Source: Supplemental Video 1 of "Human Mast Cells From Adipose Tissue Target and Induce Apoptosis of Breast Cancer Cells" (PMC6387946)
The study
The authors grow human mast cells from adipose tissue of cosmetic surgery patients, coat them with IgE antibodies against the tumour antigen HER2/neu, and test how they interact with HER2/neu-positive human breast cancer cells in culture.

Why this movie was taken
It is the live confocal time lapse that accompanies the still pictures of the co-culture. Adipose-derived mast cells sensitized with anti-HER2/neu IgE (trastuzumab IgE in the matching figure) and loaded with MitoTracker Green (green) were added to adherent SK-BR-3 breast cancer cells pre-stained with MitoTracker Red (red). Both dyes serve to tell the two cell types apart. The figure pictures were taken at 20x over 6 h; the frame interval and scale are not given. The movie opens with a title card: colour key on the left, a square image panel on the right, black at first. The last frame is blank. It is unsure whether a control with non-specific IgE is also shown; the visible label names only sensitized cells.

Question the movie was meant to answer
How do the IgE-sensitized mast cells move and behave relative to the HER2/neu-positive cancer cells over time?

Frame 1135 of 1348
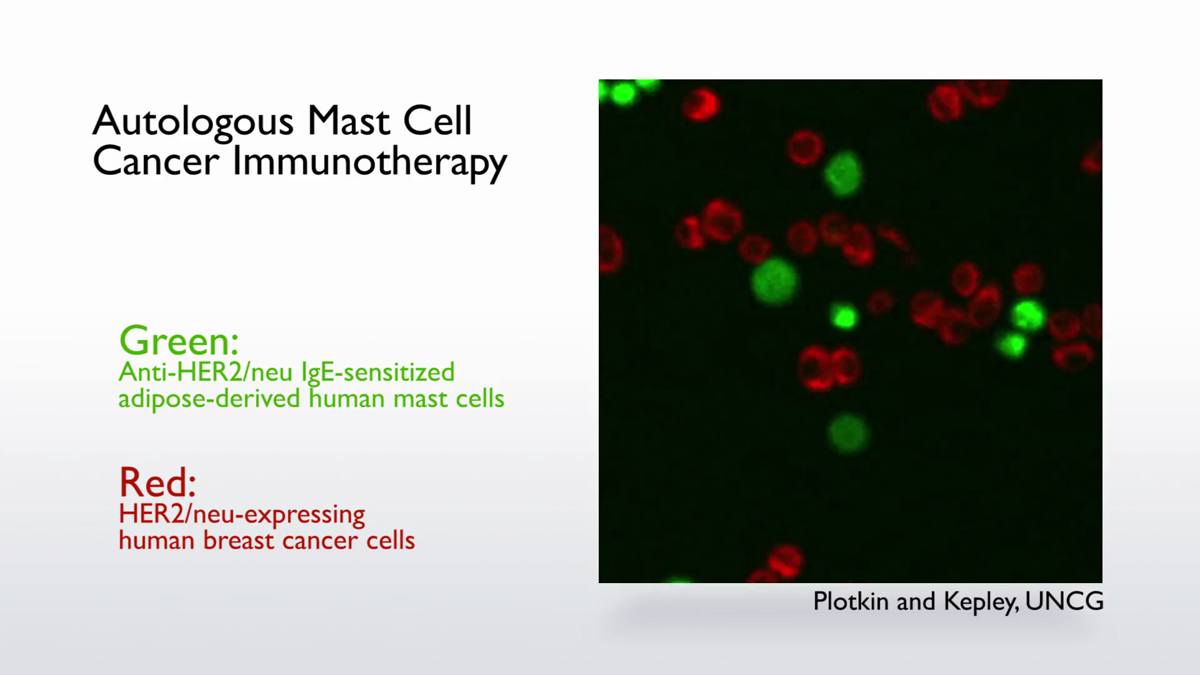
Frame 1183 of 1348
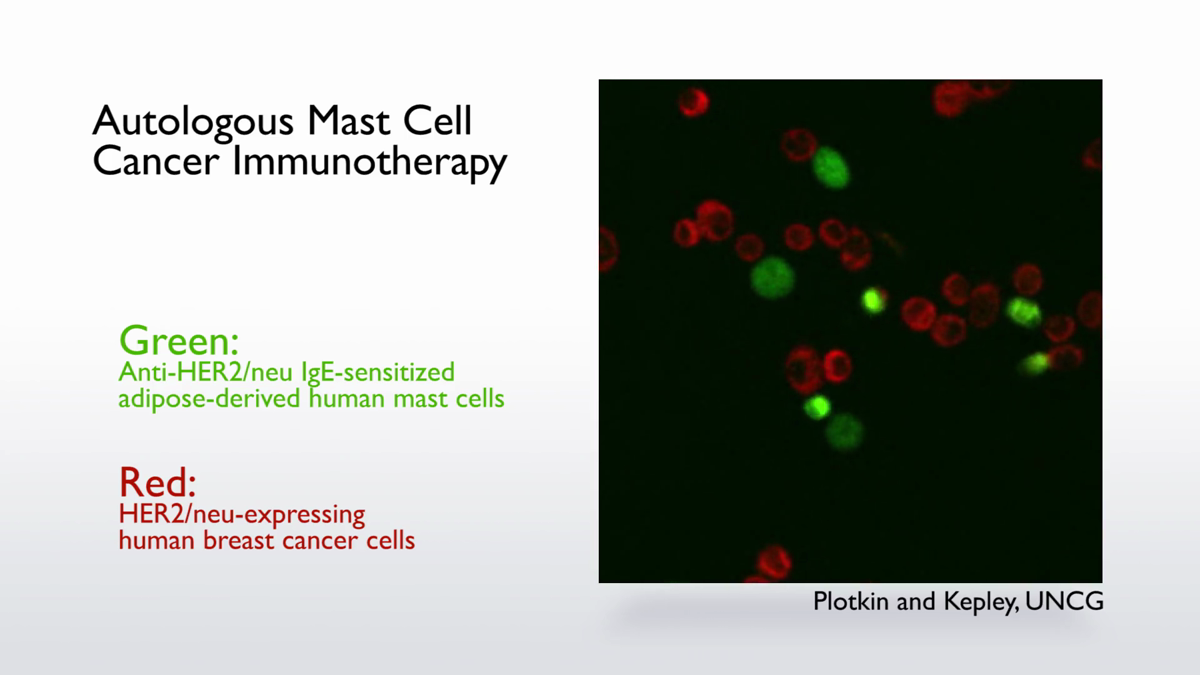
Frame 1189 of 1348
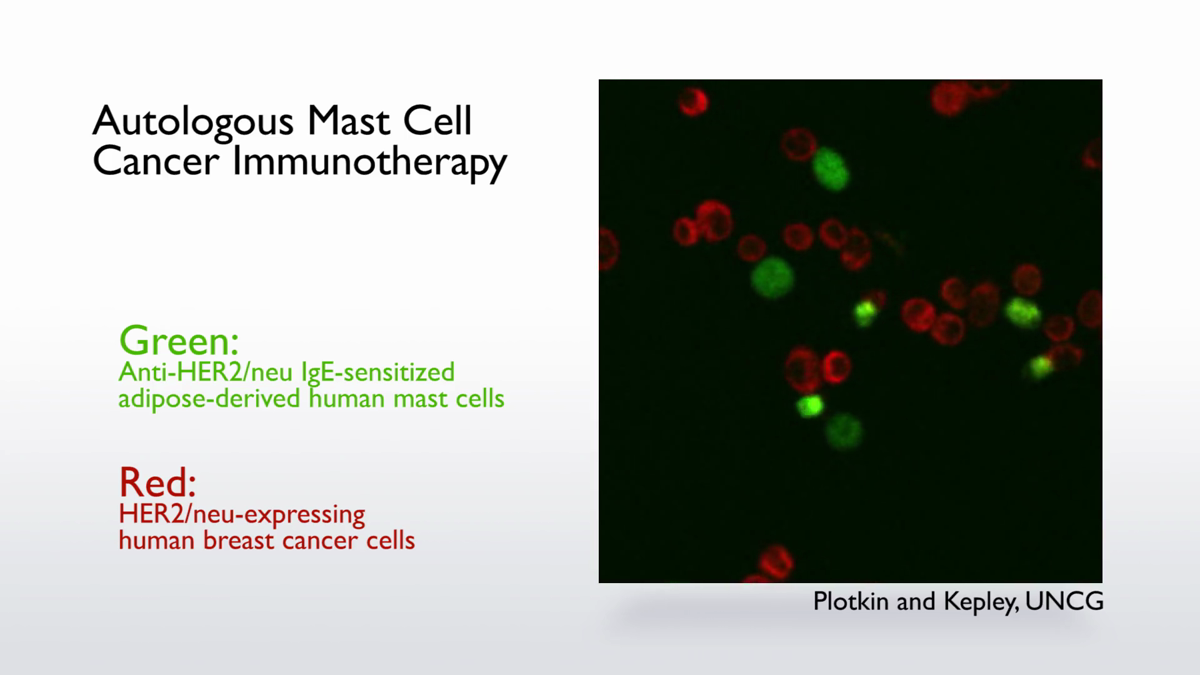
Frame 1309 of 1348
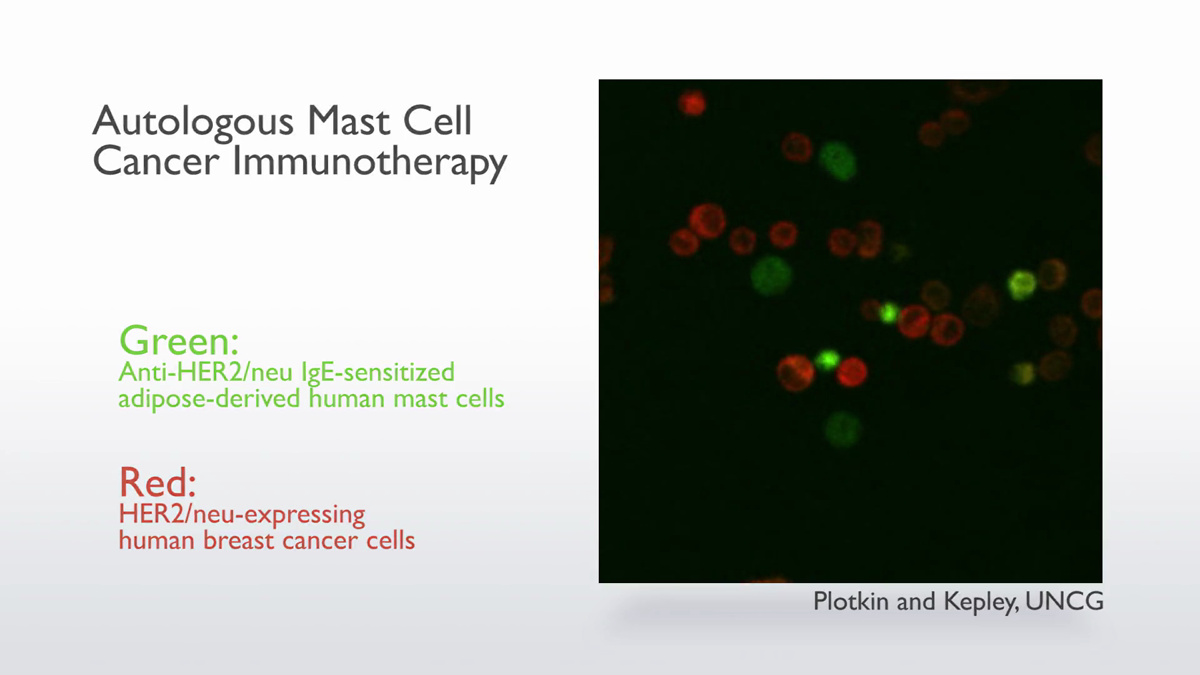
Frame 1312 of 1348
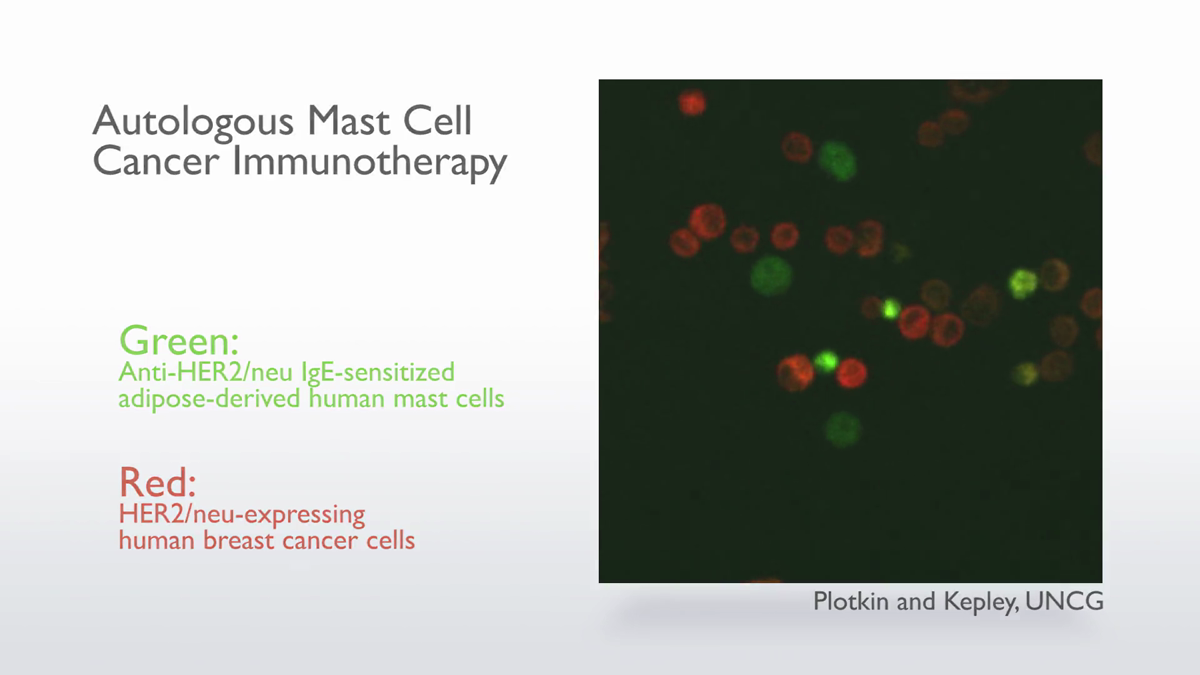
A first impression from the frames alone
Mast cell passes over one red-labelled target and moves on to the next, keeping contact with the first. Seen: the nearby large mast cell gives a steady reference. The mast cell starts on one side of the compact body, overlaps it and backs off around 1178-1216. It lies over the body's position at 1254, then emerges on the opposite side by 1292-1309, touching a new cancer cell pair. The body stays nearly in place from 1216 to 1309. This revises my notes, which said the body shifted around the mast cell. Inference: the mast cell walks over or under its target, probing it first and then moving to another without letting go. It travels in a different direction from the cell that crosses the gap nearby, which argues against common flow. HER2-IgE could supply the grip, but general adhesion could too.

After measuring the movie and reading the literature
Mast cell crosses one target, reaches the next
In one case, a small mast cell carrying anti-tumour antibody stayed against a small red-labelled body for most of a movie of about six hours, shifted from one side of it to the other with some slipping back, and ended up also touching a neighbouring cancer cell; why it did so was not tested.

The decisive tests could not be run. There are no z-stacks, no second movie and no non-specific-IgE time lapse, so depth, IgE dependence and purpose are untested. The event was found in 1 of 8 green cells inspected closely, in one acquisition.

Mast cells armed with tumour-specific IgE are expected to bind a cancer cell and discharge onto it, and the source paper says only that they bind. In this movie one small mast cell does something livelier. It reaches a small, dim red-labelled body at about frame 1138 and from 1147 onward the outlines always touch or overlap in projection, with centres never more than 20.4 px apart. Until about 1252 it lies on one side. By 1258 it is on the other and stays on that side, although it slides back over the body at 1267 and 1282. At 1309 it abuts the next cancer cell.

Did the mast cell move, or the body? Mostly the mast cell. Counting only frames where the body is well exposed, the body holds its place relative to the next cancer cells to about 5 px while the mast cell shifts about 23 px. Yet the body is not inert. Before the crossing it moved more than the mast cell (14.3 against 3.1 px), and in the crossing step it travelled 8.9 px the same way, unless that is fit bias. Mutual tugging is therefore part of the event. The ratio of net movements ranges from 2.6 to 15 with the chosen reference.

A focus jump or splice is unlikely, since the rest of the panel is steady. Bulk flow is unlikely, since a nearby cell moves elsewhere and large green cells stay put. The body may be a dying cell or fragment rather than an intact SK-BR-3 cell. Colour is a weak guide to overlap, because dyes mix between cells over time and another small cell has a yellow half without lying over a red one.

Of the other cells, one bridges two cancer cells, one changes neighbour, and none was shown to cross a target and reach another.

The paper's Figure 3A contains this cell at 2, 4 and 6 h but does not mark it. The nearest precedent is motile scanning and lingering attachment of activated natural killer cells, which also sometimes drag their target; contact with several targets is known in those cells, and the same group reported mast cells with multiple engagement points. What remains new is one mast-cell anecdote of a known kind. 'Probing' and 'IgE grip' stay as suggestions.

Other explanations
Percentages are judgements; rivals overlap.
1. The body swings round a fixed mast cell: about 5% for the side switch itself. Against: mast net movement exceeds the body's in all three frames of reference (35.6/2.3, 29.8/7.9, 31.5/12.2 px). For: before 1249 the body was the main mover (14.3 against 3.1 px).
2. Mutual tugging or rotation of the pair: about 10% as the whole account, and likely a contributor. For: shared 8.9 px body step at 1249-1258. Against: rotation would displace both centres oppositely; they moved the same way.
3. Focus change or splice: about 3%. Against: no whole-field jump; the pair and upper large cell moved 0.6 px or less relative to the panel or each other during that step.
4. General adhesion with random crawling rather than IgE-held grip: not separable from the IgE reading (about 50:50). This is a rival to the mechanism, not to the track. Figure 3B gives four control stills from another field at 40x.
5. The body is engulfed or carried debris: about 12%. Against: it re-emerges outside as a dim disc at 1297-1309. For: it is dim, small and was displaced with the cell.
6. Passive jostling or convection: about 10%. Against: neighbours move otherwise or not at all.

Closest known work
NEAREST: PMC3945532 (opened in passages). NK cells show 'motile scanning' of a target during conjugation (25% of activated, 8% of resting conjugates by its criteria), then an attachment phase while seeking to leave, sometimes dragging the target. Same in kind, even to the dragged target; differs in cell type, number and scale. LEFT AS NEW: one mast-cell example that also reaches a second cell.
- PMC1828617 (opened in passages): NK cells make serial contacts, may contact two or more targets at once, and some stay attached after lysis. Same: second contact. Differs: NK cells, killing scored.
- PMC9097604 (opened in passages), same group: HER2-IgE mast cells 'penetrate and migrate through' tumour cell masses and are internalised. Same cell type; no single-cell hand-over in the passages read.
- PMC9220880 (opened in passages), same group: mast cells with 'multiple cancer cell engagement points', spreading across cancer cells, nanotubes. This already covers multiple contact in mast cells; no tracked side switch in the passages read.
- PMC6387946 (source, opened): binding only.
- PMC13030966, PMC10917768 (abstracts only): MitoTracker transfer and mislabelling, a caveat on red in green cells.

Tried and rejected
- Three showings as repeats: rejected. Final-clip 1231, 1255, 1261, 1285, 1309 match second-clip 970, 1012, 1021, 1063, 1108 in order; same dx course, -15 to +17.
- 'Mast cell moves 15 times more than the body' (my earlier wording): withdrawn, true only relative to the next pair; 2.6 to 15 times depending on reference.
- Other cells as independent examples: one inserts between two SK-BR-3 cells (bridges two, but does not cross one); one medium cell shifts from one neighbour to another without crossing; one stays beside a single cell; in the cluster one cell overlies a red cell but identity is not resolved later.
- Lower large green cell as reference: dropped, lost by thresholding late.
- Orthogonal strips for depth: saturated and mixed.
- Red in the mast cell as uptake from the body: red/green ratio rises 0.2 to about 0.5 and stays, but green fades, other small cells redden and red cells gain green. Not claimed; it also weakens the two-colour overlap reading.
- Speed: no scale or interval.
- A panorama of late overview frames in a check failed on a missing frame; 67-259 were seen.

